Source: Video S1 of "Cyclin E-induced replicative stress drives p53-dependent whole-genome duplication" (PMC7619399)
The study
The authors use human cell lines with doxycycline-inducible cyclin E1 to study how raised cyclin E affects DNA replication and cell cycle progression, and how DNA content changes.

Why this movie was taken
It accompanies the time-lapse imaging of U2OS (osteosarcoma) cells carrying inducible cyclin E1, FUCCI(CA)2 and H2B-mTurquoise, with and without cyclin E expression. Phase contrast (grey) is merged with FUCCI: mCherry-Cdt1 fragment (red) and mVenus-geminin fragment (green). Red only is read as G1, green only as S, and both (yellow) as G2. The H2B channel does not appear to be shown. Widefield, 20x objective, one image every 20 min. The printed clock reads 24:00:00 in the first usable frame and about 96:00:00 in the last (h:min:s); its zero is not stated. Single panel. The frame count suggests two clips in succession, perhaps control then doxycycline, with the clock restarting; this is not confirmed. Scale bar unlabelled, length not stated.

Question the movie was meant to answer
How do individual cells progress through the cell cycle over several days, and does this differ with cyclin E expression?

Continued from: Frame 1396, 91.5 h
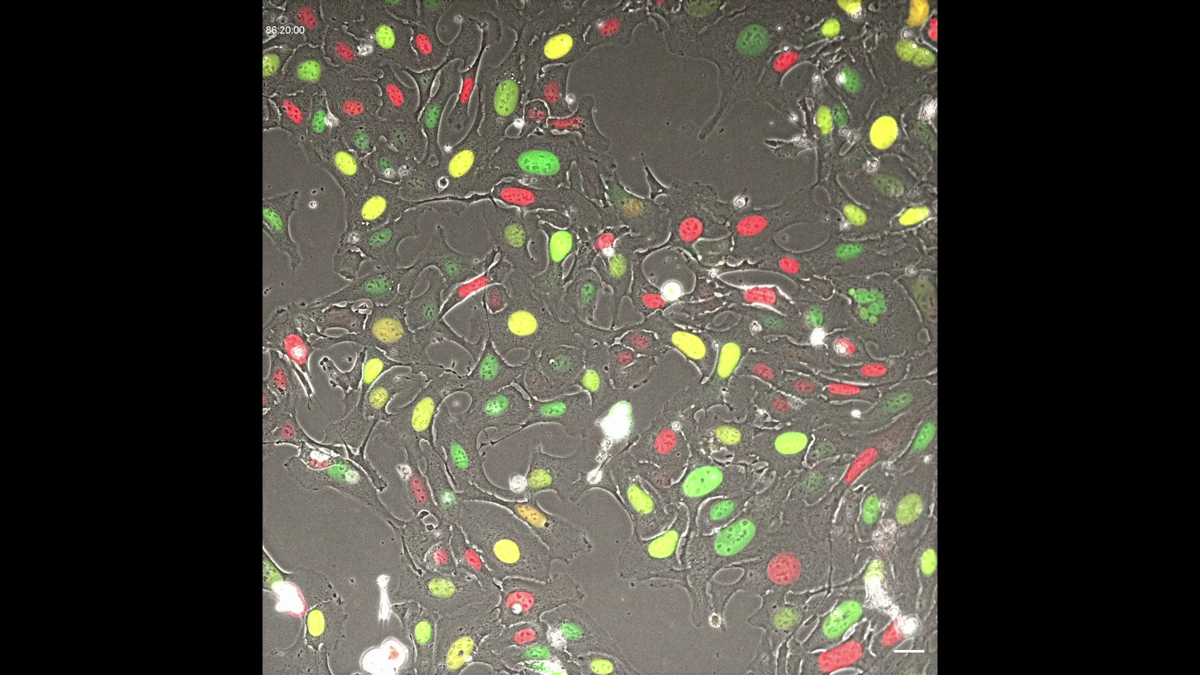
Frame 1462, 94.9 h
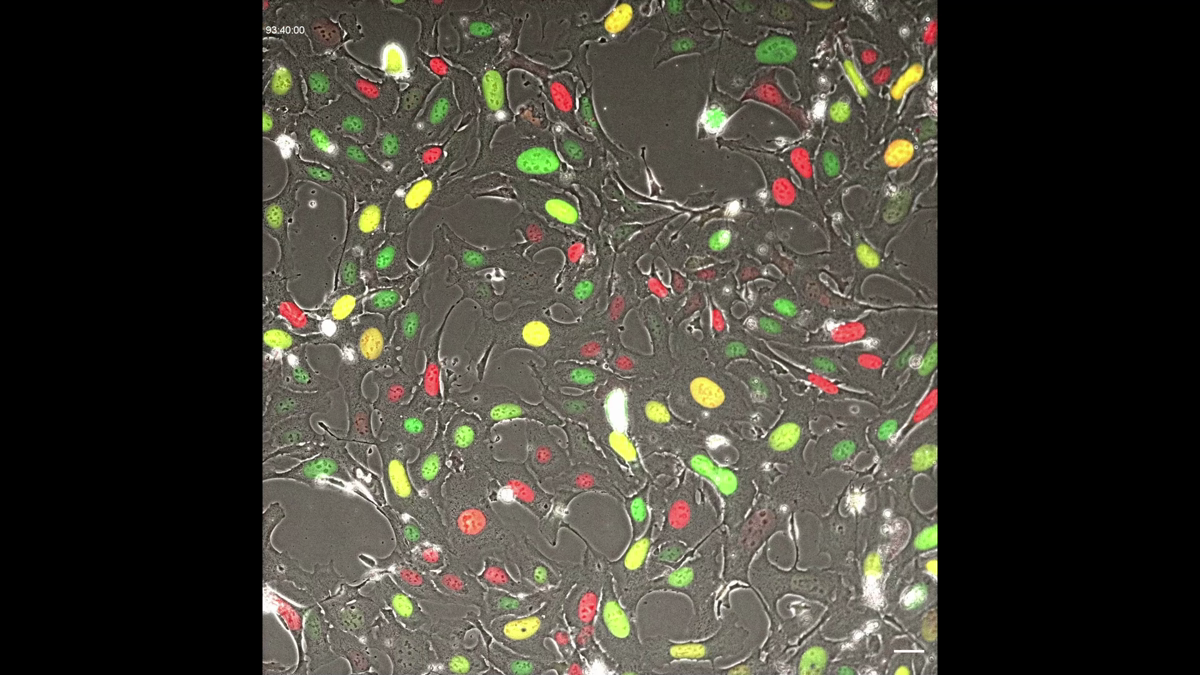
These cyclin E1-induced cells keep leaving G2 without dividing, and some re-entered cells now stop again. The lobed nucleus of one probable slippage cell stays geminin-rich until about 88:40, then fades to faint Cdt1 by 93:40 without rounding. The middle arrowed cell, geminin-positive since 74:00, does the same: its single large nucleus loses geminin between about 90:40 and 93:20 while flat and turns faintly Cdt1-positive. This suggests APC/C-Cdh1 can reactivate after the extra S phase, which in principle could permit another. The lower formerly arrowed cell beside it finally loses Cdt1 between 88:00 and 90:40, after about 20 h in a G1-like state, as expected at S entry.

First exits continue: one double-positive cell at lower centre shifts slowly to mostly Cdt1 by 93:40. One of the mid-field pair leans toward Cdt1 but keeps geminin, so its fate is open. Others, including the round central nucleus, hold both reporters.

Normal mitosis is much faster. A small mid-field cell retracts by 91:20, has two lobes by 92:20 and flat Cdt1-positive daughters by 93:40. The collapsed cell stays refractile with no daughters, supporting death.

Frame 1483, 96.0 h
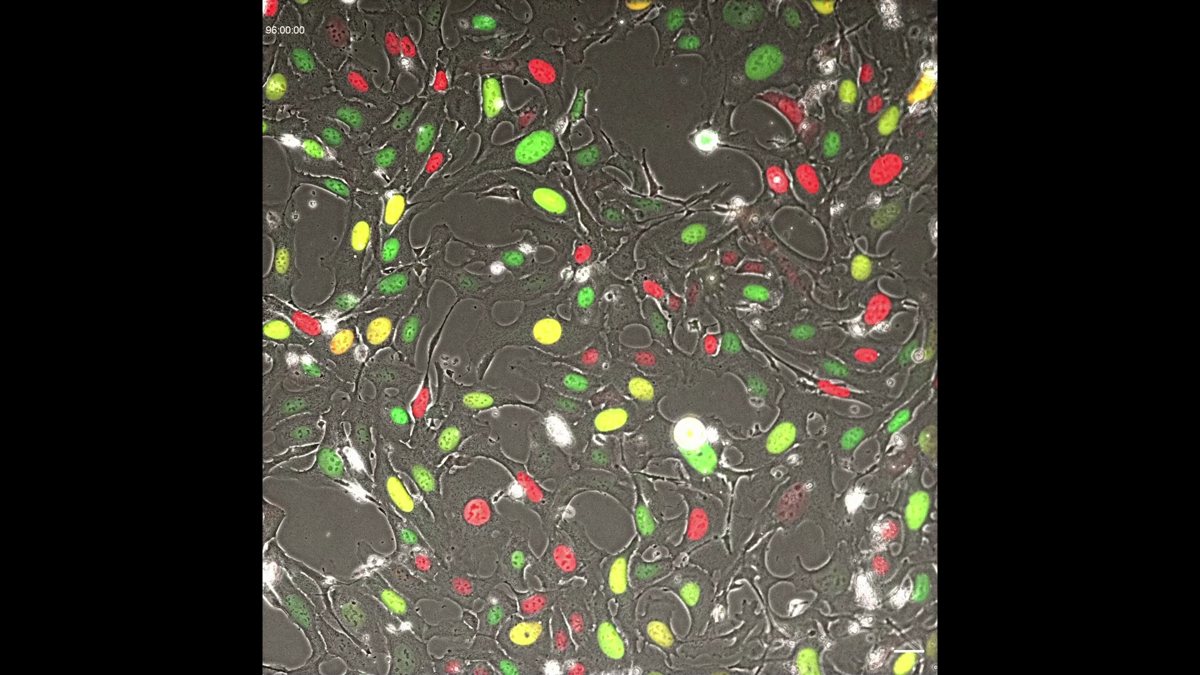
At the end of the clip, these cyclin E1-induced cells still leave G2 by both routes. Mitosis works in several: the round upper-left cell loses geminin between 95:00 and 95:20 and leaves two small Cdt1-positive daughters, and a lower-right cell rounds by 95:00 and shows two such nuclei by 96:00. The large double-positive nucleus at upper right instead turns Cdt1-only by 95:00 while flat and undivided, again fitting APC/C-Cdh1 activation outside mitosis. The lower formerly arrowed cell now carries faint geminin in one nucleus, so it too has probably re-entered S.

The larger mid-field cell that had leaned toward Cdt1 rounds by 94:20. It is still round with both reporters at 96:00, slower than its neighbours, perhaps through a spindle checkpoint delay. The central round nucleus also remains double-positive.

Gaps persist at 96:00, whereas those in the control had closed. Starting density explains little of this: nuclei rose from about 54 to 150 here, against 70 to 460 in the control, so lost divisions and death probably account for most. About a fifth of nuclei exceed twice the starting median area, against about 1% in the control. DNA doubling remains inferred, since the reporters do not measure it.

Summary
These U2OS cells advance through the cycle by destroying regulators in order. CRL4-Cdt2 removes Cdt1 in S phase, and APC/C removes geminin from anaphase through G1. In the first clip, the uninduced control, most cells alternate S/G2 with quick mitosis and a G1 of about 5 to 6 h; two tracked sisters cycled in about 20 h. The sheet closes by about 83:00. Long G2 states, one mitosis that failed around a single nucleus and one death after mitotic arrest show the background.

In the doxycycline clip, cyclin E1 is presumably high. Many cells still divide, and early daughters keep Cdt1 for a shorter time. From about 30:20 others accumulate both reporters and stay flat for 10 h or more. From about 45:00, some lose geminin over hours without rounding, probably through APC/C-Cdh1 reactivation, then lose Cdt1 and regain geminin around one large nucleus, the first by about 56:20. Others slip from mitoses lasting about 5 to 14 h, with lobed or multiple nuclei. At 96:00, large nuclei, many double-positive cells, dead cells and gaps coexist with fresh divisions. Nuclei rise from about 54 to 150, against 70 to 460 in the control.

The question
The movie largely answers this. Controls mostly divide between S phases, whereas a visible subset of induced cells stalls in G2, skips or fails division, and re-enters S. The best evidence is the left-edge cell from 43:20 to 56:20, the middle arrowed cell from 60:20 to 74:00, and the lobed nucleus after mitotic arrest from 63:40 to 68:20. Double-positive nuclei make up about a quarter to a third of the induced population from 43:20 on, against about 1% of the control. G1 also shortens early: daughters born before 50:00 kept Cdt1 for a median of about 2.5 h (20 tracked) against 5 h (21 tracked), though many tracks were lost, more in the control. After 50:00 too few induced births were tracked to tell. How often each fate occurs is not shown, with one field per condition and arrows on selected cells. The reporters do not measure DNA, so doubling remains inferred.

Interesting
Re-entered cells may stop again. A lobed nucleus lost geminin while flat between 88:40 and 93:40, and the middle arrowed cell did so by 93:20, so APC/C-Cdh1 might reactivate repeatedly, allowing further doublings. Confidence is good for these two cells, low as a general pattern. Tracking H2B intensity with EdU pulses would test it.

Leaving G2 did not guarantee prompt re-entry. After losing geminin, the middle arrowed cell took about 7 to 10 h to regain it, while the right-hand and lower ones stayed Cdt1-positive for roughly 17 to 20 h. Residual p21 or lower cyclin E-CDK2 activity could explain this. I am sure of the difference, unsure of the cause. A CDK2 activity sensor with tagged p21, plus p53 or p21 depletion, would test it.

Neighbouring induced cells either divided normally or failed. Differences in cyclin E1 level, inherited damage or cycle position at induction could decide fate. U2OS cells also carry a truncated WIP1 phosphatase; in RPE1 this mutation raises the damage needed to collapse G2 and lets damaged cells enter mitosis [PMC12316910], which might explain why flat exit and mitotic slippage appear side by side here. The heterogeneity is clear, its cause a guess. Tagged cyclin E1 with a 53BP1 reporter, followed through lineages with and without WIP1 inhibition, could separate these.

